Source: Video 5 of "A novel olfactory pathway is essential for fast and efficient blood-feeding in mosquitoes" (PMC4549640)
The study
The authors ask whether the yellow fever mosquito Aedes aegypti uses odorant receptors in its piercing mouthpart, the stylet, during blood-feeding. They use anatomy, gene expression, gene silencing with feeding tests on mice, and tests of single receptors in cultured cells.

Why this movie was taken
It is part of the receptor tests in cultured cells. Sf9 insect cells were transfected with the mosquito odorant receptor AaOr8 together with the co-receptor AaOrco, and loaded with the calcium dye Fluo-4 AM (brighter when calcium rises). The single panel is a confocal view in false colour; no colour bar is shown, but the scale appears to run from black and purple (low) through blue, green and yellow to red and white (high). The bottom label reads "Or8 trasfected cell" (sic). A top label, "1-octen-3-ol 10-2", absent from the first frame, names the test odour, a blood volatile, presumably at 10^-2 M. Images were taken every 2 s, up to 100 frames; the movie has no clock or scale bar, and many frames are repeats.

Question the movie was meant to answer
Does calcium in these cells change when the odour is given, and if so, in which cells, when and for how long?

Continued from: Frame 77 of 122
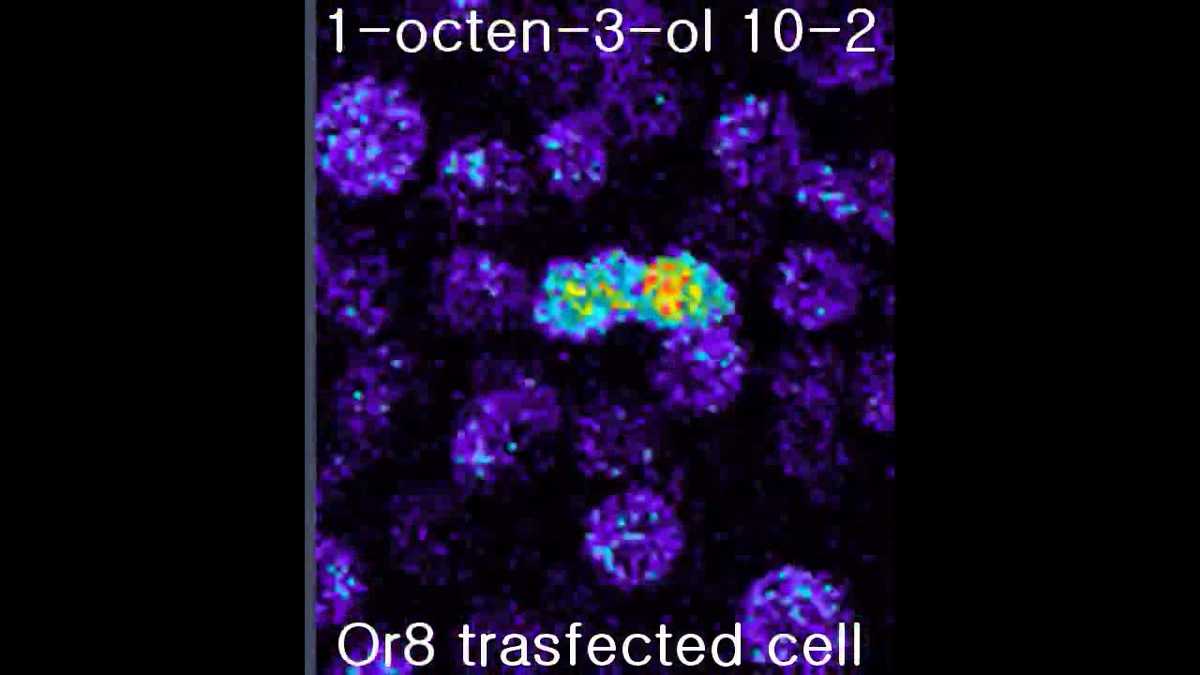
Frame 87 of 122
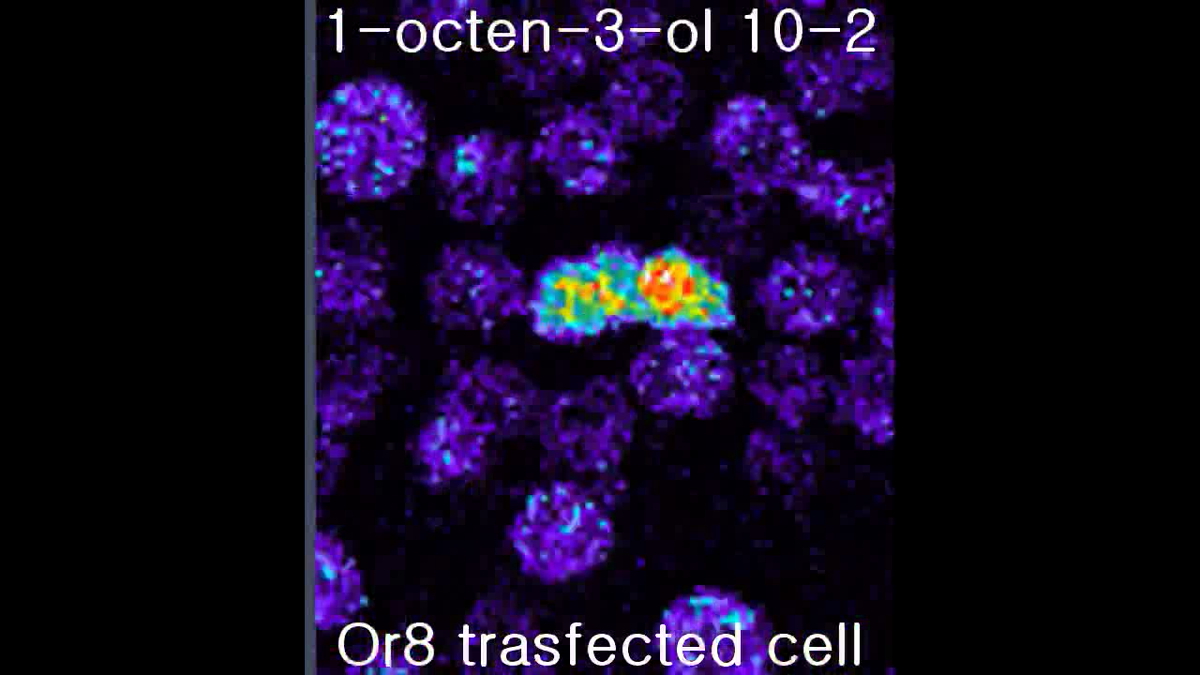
The pair's calcium rise is still building in both cells, so entry, probably through AaOr8/AaOrco, continues to outrun removal. After a brief pause in the first new image, both cells climb over the next three, about 6 s. The right-hand cell's core reaches what is probably the top of the display scale, where further increase could be hidden. The left cell brightens near the contact zone and across its middle, and on the display scale its gain remains proportional to its partner's, though no clear wave crosses the contact.

Insect receptor channels in other cells open quickly on binding odour, so this slow climb probably reflects gradual odour arrival or a small calcium current. Damage from such concentrated octenol is another possibility, but drifting neighbours and the cell beneath the right-hand one stay dim, which argues against widespread leakage. One caution is that the pair was bright from the start, which exaggerates its rise to the eye. A proportional rise in the dim cells would still have brought them to about the left cell's original brightness, and none has got there, unless the display hides the lowest signals.

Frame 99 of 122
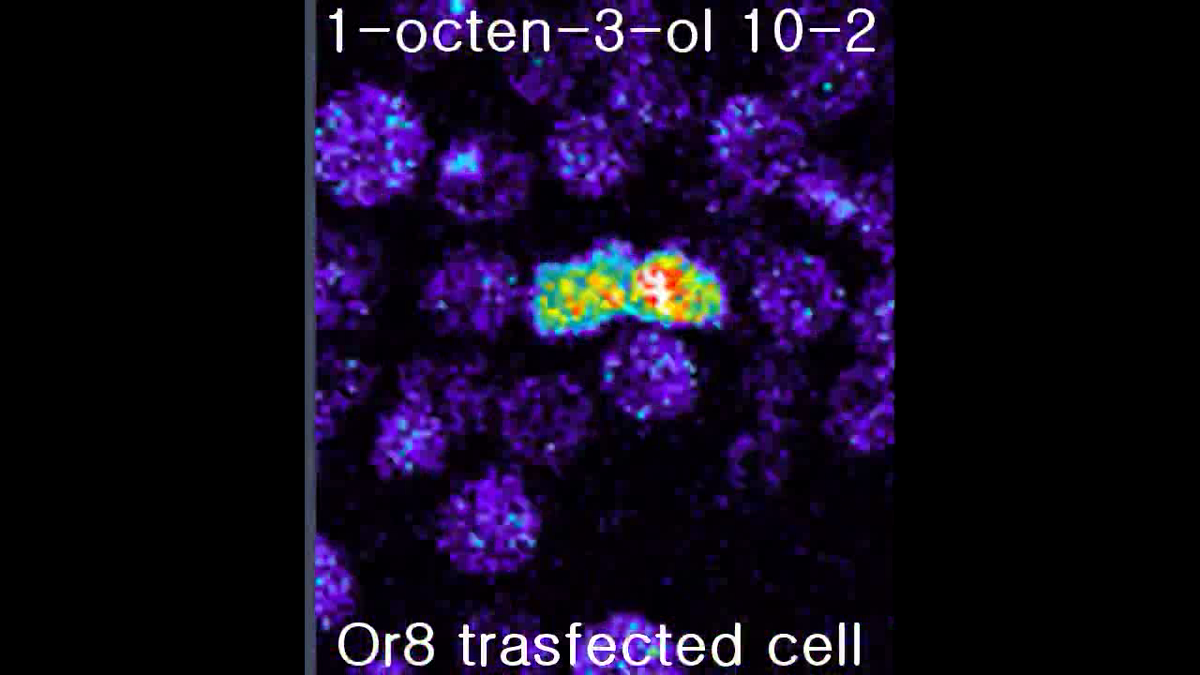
The right-hand cell of the pair is keeping its calcium high and probably still raising it, while its partner has levelled off at a moderate elevation. Over about five new images, roughly 10 s, the right-hand cell's near-ceiling Fluo-4 core enlarges modestly and persists. The left cell's strongest points come and go, even near the contact zone, without a further net gain.

A sustained rise without clear spikes fits continued entry through AaOr8/AaOrco while odour remains, with pumps unable to restore baseline; repetitive store release would more typically produce oscillations. Gross membrane rupture is also less likely, since the pair retains its dye, though subtler octenol damage is possible.

The dim cell underneath slides toward the pair's junction without brightening, so proximity to responding cells is not enough to raise its calcium. Other neighbours drift but stay dim. One, above and left of the pair, keeps a bright patch at its edge, perhaps a dye-filled compartment, without a whole-cell rise.

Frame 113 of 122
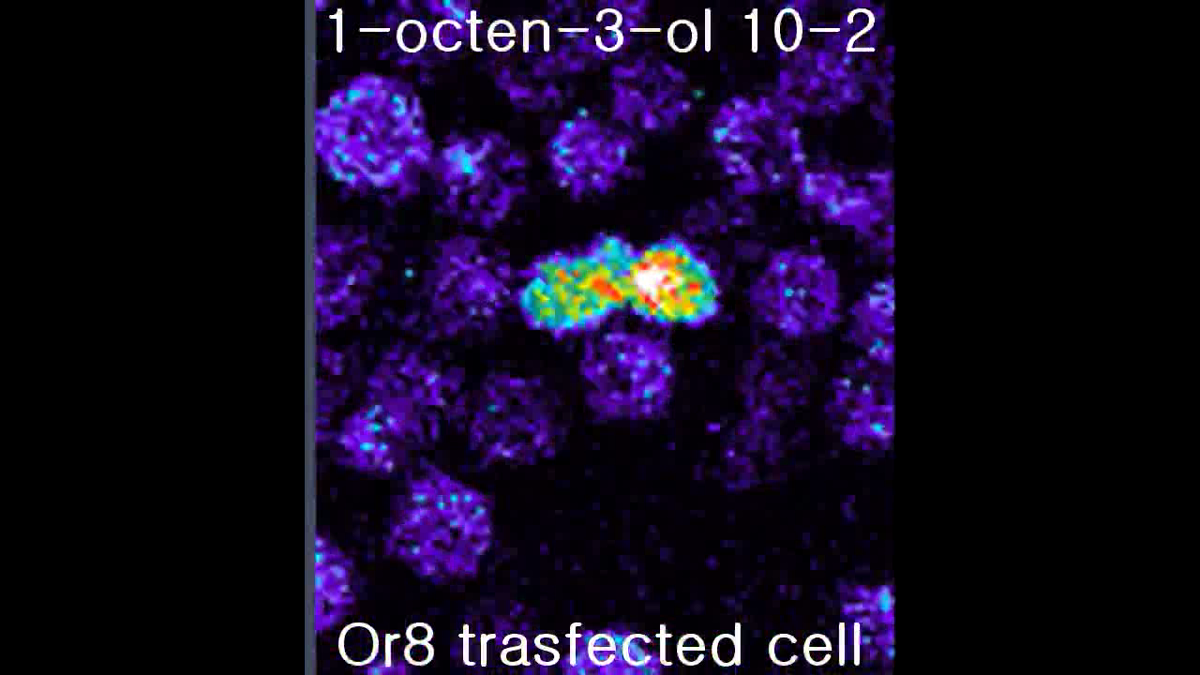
The right-hand cell of the pair is holding its calcium high, with no recovery toward baseline. Over six new images, roughly 12 s, its near-ceiling Fluo-4 core shrinks a little midway, then returns as a more compact patch. The left cell stays at its moderate level, its strongest points mostly toward the contact zone.

The rise has been plain for about 40 s while the odour label remains. Such persistence suggests AaOr8/AaOrco channels have not closed or desensitised enough for the pumps to catch up. The level looks closer to a plateau than before. A saturated display could conceal further increase in the right-hand cell, but the left cell is well below the ceiling and is also flat, so its plateau is real on this display. Without odour washout or cells lacking AaOr8, octenol-induced injury also remains possible.

The whole pair shifts slightly, partly in the direction its neighbours drift, so residual flow may be tugging it, without a lasting calcium change. The cell beneath slides to just below the junction of the two yet stays dim, like nearly all the others, so the sustained response remains confined to the pair.

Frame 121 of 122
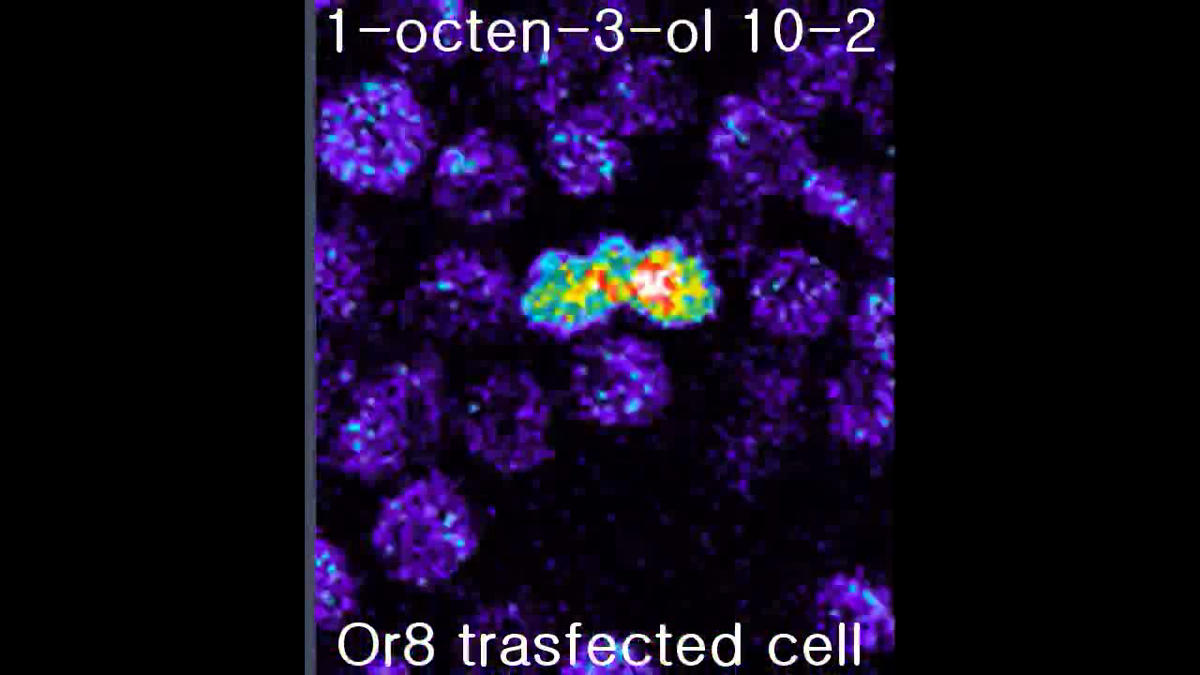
The right-hand cell of the pair still holds its calcium high almost at the movie's end, so entry, probably through AaOr8/AaOrco, still roughly matches removal at a raised level. Over three new images, some 6 s, its near-ceiling Fluo-4 core changes shape slightly without clear growth or decline. The left cell is just as steady, and because its signal lies well below the display ceiling, it supports a true plateau better than its saturated partner can. Its strong points now nearly meet its partner's at the contact, but such points have come and gone before, so they do not show calcium crossing.

The other cells keep drifting and stay dim, including the one beneath, which sits just below the pair's junction.

The response is therefore slow, sustained and confined to two cells that were bright from the start, each ending at a little over twice its resting level on the display scale. It has been plain for about 46 s, a minimum since no recovery is seen. This fits octenol activating AaOr8/AaOrco in a few receptor-bearing cells, but without washout or receptor-free controls here, octenol injury remains possible.

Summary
Sf9 cells given AaOr8 and AaOrco act as odour sensors: in other work such pairs form cation channels that open on odour binding, and Fluo-4 reports the calcium that enters. The movie has no clock, so my times come from counting new images at 2 s each; sizes are on the display scale, which may not be linear.

Through frame 25 the cells rested, with pumps presumably balancing leak. Around frames 27–29 fluid probably swept loose cells aside, while an attached pair held on. The odour label appeared at frame 40, but most cells stayed dim.

Both cells of the pair stood above their own rest by frames 51–56 and climbed in parallel, at 7–8% of rest per image, from about frame 61 to 87. The right-hand core reached the display ceiling by then. The left cell levelled off from about frame 92 and the right from about frame 101, each at a little over twice rest. Both remained raised at frame 121, about 46 s after frame 65. Neighbours drifted but stayed dim.

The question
Partly answered. Calcium almost certainly rises, but clearly only in the attached pair: compare frames 1 and 27 with 65, 87 and 121. The right-hand cell is brighter throughout, but neither leads: measured against its own rest, the left cell rises at least as early and as much. The rise becomes convincing by frames 56–65, 12–20 s after the label, and lasts at least 46 s; no recovery is seen.

The start is less certain. The left cell's flare around frame 32 was a mobile body passing; its own gain begins near the label. Labels may not mark delivery: in a companion movie (Or49, 2-ethyl-1-hexanol) the bright cells began to rise roughly seven images before the label. Specificity is also open. In another companion, Or8 cells rise similarly with cyclohexanol, although in other work this receptor strongly prefers (R)-1-octen-3-ol (PMC3128099). None of the companion cell movies I viewed is a solvent, receptor-free or washout control. The result fits octenol opening AaOr8/AaOrco, but cannot prove it.

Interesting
The responders were bright before any odour: the right cell nearly three times and the left nearly twice as bright as typical dim cells. In the three companion cell movies, too, the cells that rose strongly were already bright. A doubling in dim cells should have been visible here and was not, though two cells above the pair crept up slightly. Receptor-bearing cells may rest higher because Orco channels leak, or bright cells may simply be better loaded or healthier. A ratiometric dye, a tagged receptor and an Orco blocker would test it.

The two responders touch and rise in step, without a wave, while a touching third cell stayed dim. Sisters sharing receptor DNA and meeting the odour together would explain this most simply; coupling through innexin junctions is possible. Confidence is low; test with junction blockers, dye transfer and isolated expressing cells.

The right-hand cell loses its tapered end and becomes rounder between frames 27 and 121, while a lobe stands out near the contact from about frame 77. Calcium-driven contraction, swelling from cation entry or octenol injury could cause this, as could flow. In companion Or49 movies one bright cell grows lobes and others rise and then fade under the label, so harm from such concentrated alcohols deserves testing. I am moderately sure of the shape change but not of its cause; membrane labelling, a viability dye and calcium-free medium would help.

